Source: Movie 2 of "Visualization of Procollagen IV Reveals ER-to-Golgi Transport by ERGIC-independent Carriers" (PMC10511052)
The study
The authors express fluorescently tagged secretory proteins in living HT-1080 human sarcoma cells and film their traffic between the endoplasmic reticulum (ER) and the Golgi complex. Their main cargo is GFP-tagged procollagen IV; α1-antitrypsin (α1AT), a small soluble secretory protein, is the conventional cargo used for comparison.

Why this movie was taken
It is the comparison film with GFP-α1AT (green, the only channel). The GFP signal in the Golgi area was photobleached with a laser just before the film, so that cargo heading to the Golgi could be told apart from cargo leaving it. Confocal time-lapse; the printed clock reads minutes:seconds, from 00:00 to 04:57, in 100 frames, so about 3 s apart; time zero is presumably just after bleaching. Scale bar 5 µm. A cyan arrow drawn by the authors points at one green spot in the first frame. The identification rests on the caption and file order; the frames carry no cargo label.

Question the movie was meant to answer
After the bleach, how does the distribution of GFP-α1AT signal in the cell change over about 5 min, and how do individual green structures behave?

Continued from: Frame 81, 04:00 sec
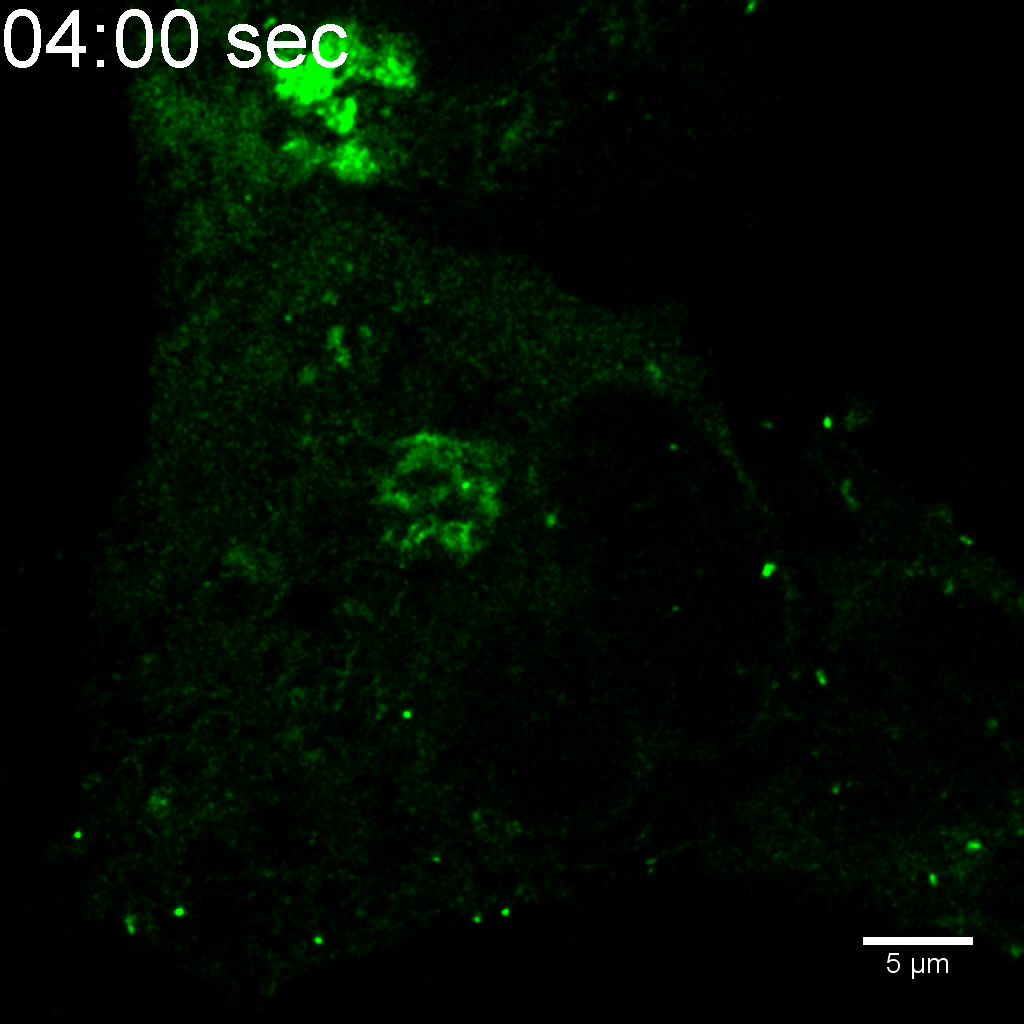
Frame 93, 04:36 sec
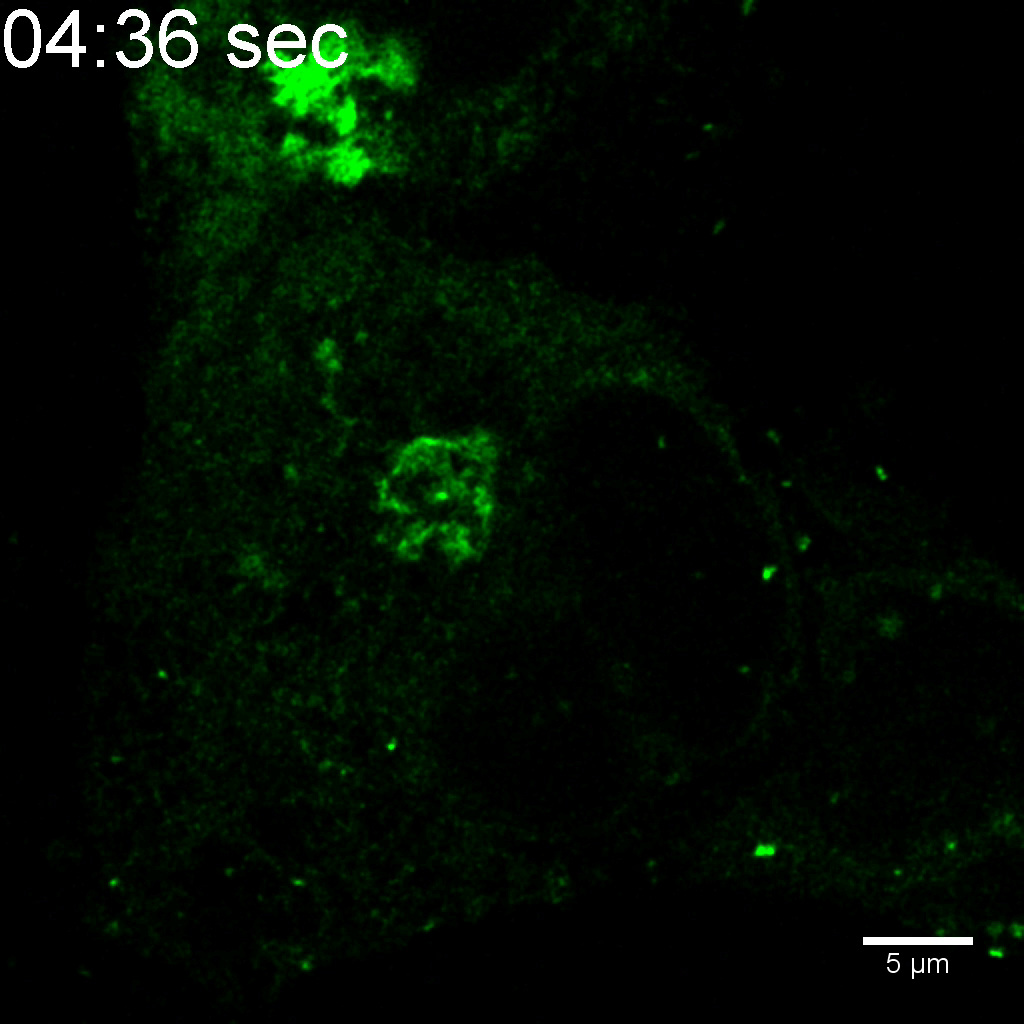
The Golgi ring gives its best delivery candidate so far and brightens again by about a tenth, reaching some three times its level just after the bleach. The punctum between ring and nucleus at 4:00 is gone at 4:03, exactly when a bright spot first stands on the ring's right limb, about 2.8 µm away, with the limb's peak signal nearly doubled. Travel at about 0.9 µm/s and docking would explain this. The spot holds through 4:24, weakens by 4:30 and is indistinct by 4:36, as spread of cargo along the ribbon would look. The link rests on one 3 s gap, and a local concentration or bud remains possible; a fainter punctum nearer the ring at 4:06 comes too late to be its source.

The inner spot noted earlier holds through 4:24, more than 40 s in all, then fades; a site on the ribbon that concentrates cargo is as likely as a docked carrier. Another small spot lies about 1 µm deeper inside the ring at 4:36.

The rounded upper-left bodies now remodel: they roughly align by 4:18, and by 4:36 a thin strand about 3 µm long runs from one toward the ring without reaching it. It may be a membrane tubule from the intermediate compartment or an endosome.

The nuclear-rim punctum holds. The ER is still loaded, but its mesh toward the lower left corner is about 40% dimmer than at the start.

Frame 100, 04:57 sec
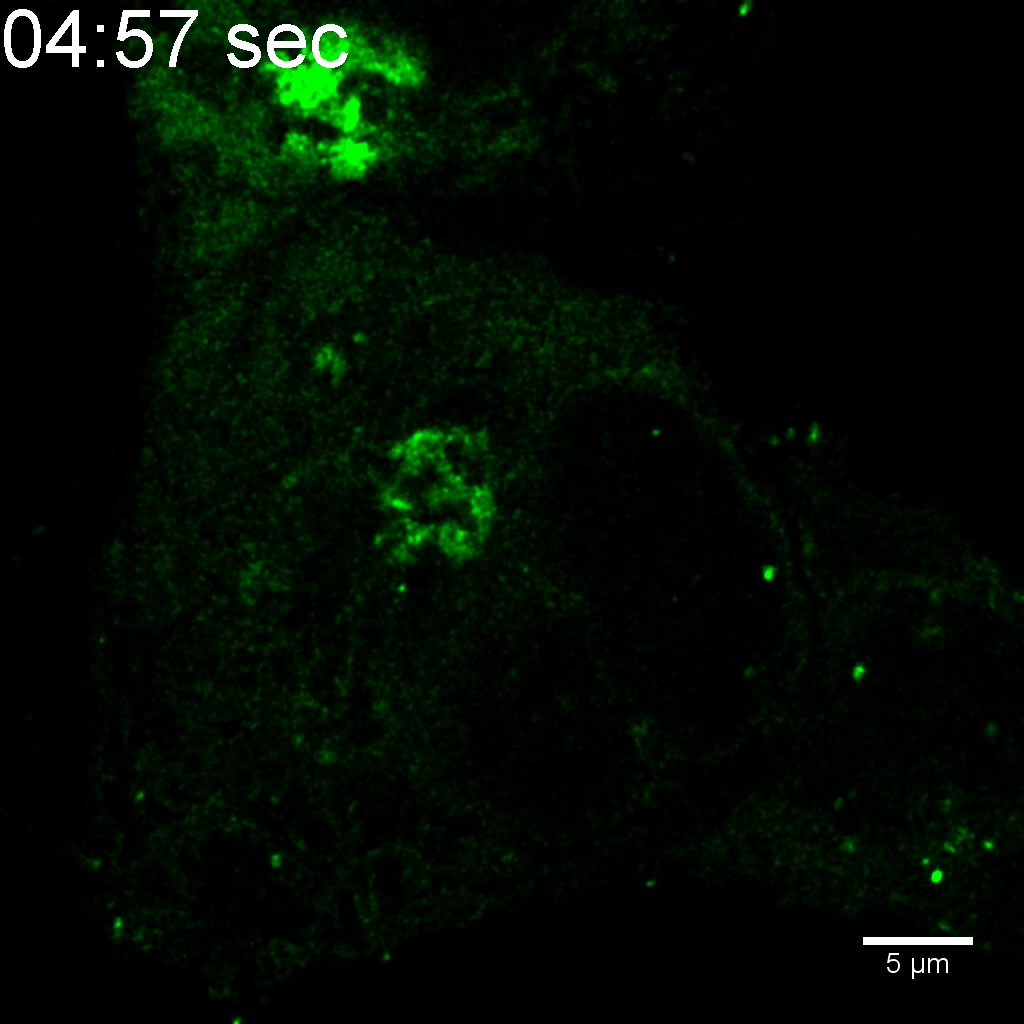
By the end of the film the bleached Golgi has partly refilled with α1AT. Its ring carries more than three times the signal present there at time zero, yet stays far dimmer than the neighbour's unbleached Golgi. The ER remains loaded, though dimmer toward the lower left corner. Steady net gain through many small, dim carriers is the likeliest account, although direct deliveries remain unproven.

Small carriers are active inside the ring. Sharp puncta appear there in successive frames about 1 µm apart, perhaps one carrier hopping; the last is clear at 4:48 and 4:51, shifting about 0.3 µm, and is gone by 4:54. By 4:57 diffuse signal crosses the ring's centre. Fusion would fit, but so would loss of focus or an outgoing carrier.

The strand from the upper-left bodies shortens by 4:39 and is lost by 4:48, as a retracting or breaking tubule might be, without visibly reaching the Golgi.

Bright puncta in the lower part of the cell are down to about a sixth of the starting number. In the right-hand neighbouring cell, whose number has not fallen, a bright carrier wanders by about 1.3 µm per step, then holds from 4:48. The nuclear-rim punctum never leaves, sitting just on the nuclear side of the rim: it may be an exit site, or a carrier tethered above or below the nucleus.

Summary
GFP-α1AT folds in the ER, collects at exit sites and is carried to the Golgi, then to the cell surface. Bleaching erased the Golgi pool, so signal returning there should be cargo arriving from unbleached compartments, chiefly the ER.

At 00:00 the cell has a loaded ER and many bright puncta but no Golgi ribbon. Two opposite changes follow. The bleached Golgi refills: faint strands by 00:15-00:18, an arch by 00:51, loops by 01:21, an almost complete ring by 01:54. Its signal keeps rising almost steadily, to about twice the starting level by 01:42, three times by 04:15 and a little more by 04:57, still far below the neighbouring cell's probable Golgi. Meanwhile bright puncta in the lower part of the cell fall from about 23 to 4, while the right-hand neighbour keeps its number. The simplest reading is that carriers loaded before the bleach are secreted and their successors from the bleached Golgi are dim. The ER stays loaded, though its mesh toward the lower left corner dims by about 40%.

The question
The movie answers the first part well. GFP-α1AT returns to a juxtanuclear, Golgi-like ring within half a minute and accumulates for five minutes. Focus alone cannot explain this, since the surrounding ER does not brighten. In HeLa cells, another soluble cargo, GFP-albumin, enters the Golgi after bleaching with a half-time of about 3-4 min (PMC4070021), a compatible pace. No pre-bleach frame shows what fraction has returned.

Individual structures are mostly small, mobile puncta or short tubules that run, pause and reverse. The arrowed one travels toward the Golgi (00:00-00:42), once perhaps at 1.4 µm/s, though two carriers may have been swapped there; another reaches the Golgi's edge at 01:18-01:21. Fusion is never directly seen. The best candidate is a punctum lost between 04:00 and 04:03, just as a bright spot appears on the ring 2.8 µm away. At 3 s in one focal plane and without markers, ER-derived and post-Golgi carriers cannot be told apart one by one; the loss of bright puncta after the bleach suggests that most of them were post-Golgi.

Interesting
1. Bright puncta disappear from the bleached cell, mostly before 02:45, and stay scarce despite a few reappearing from 03:42. I am confident of the fall, moderately confident that it is secretion of pre-bleach cargo: the neighbour above also loses its few bright tubules. Count carriers in bleached and unbleached cells, with TIRF to see exocytosis.

2. One punctum at the nuclear rim stays for five minutes, drifting only about 1 µm, while others travel. It could be a long-lived exit site or a tethered carrier. I am confident that it persists, not what it is. Test with a Sec16 or Sec31 marker and by bleaching it: an exit site should refill from the ER.

3. Compact spots linger on the ring, one near the lower limb at 03:21-03:39 and one on the right limb from 03:42 to about 04:24. They may be docked carriers, export buds or cargo-rich sites; confidence is low. Co-image cis- and trans-Golgi markers in fast 3D.

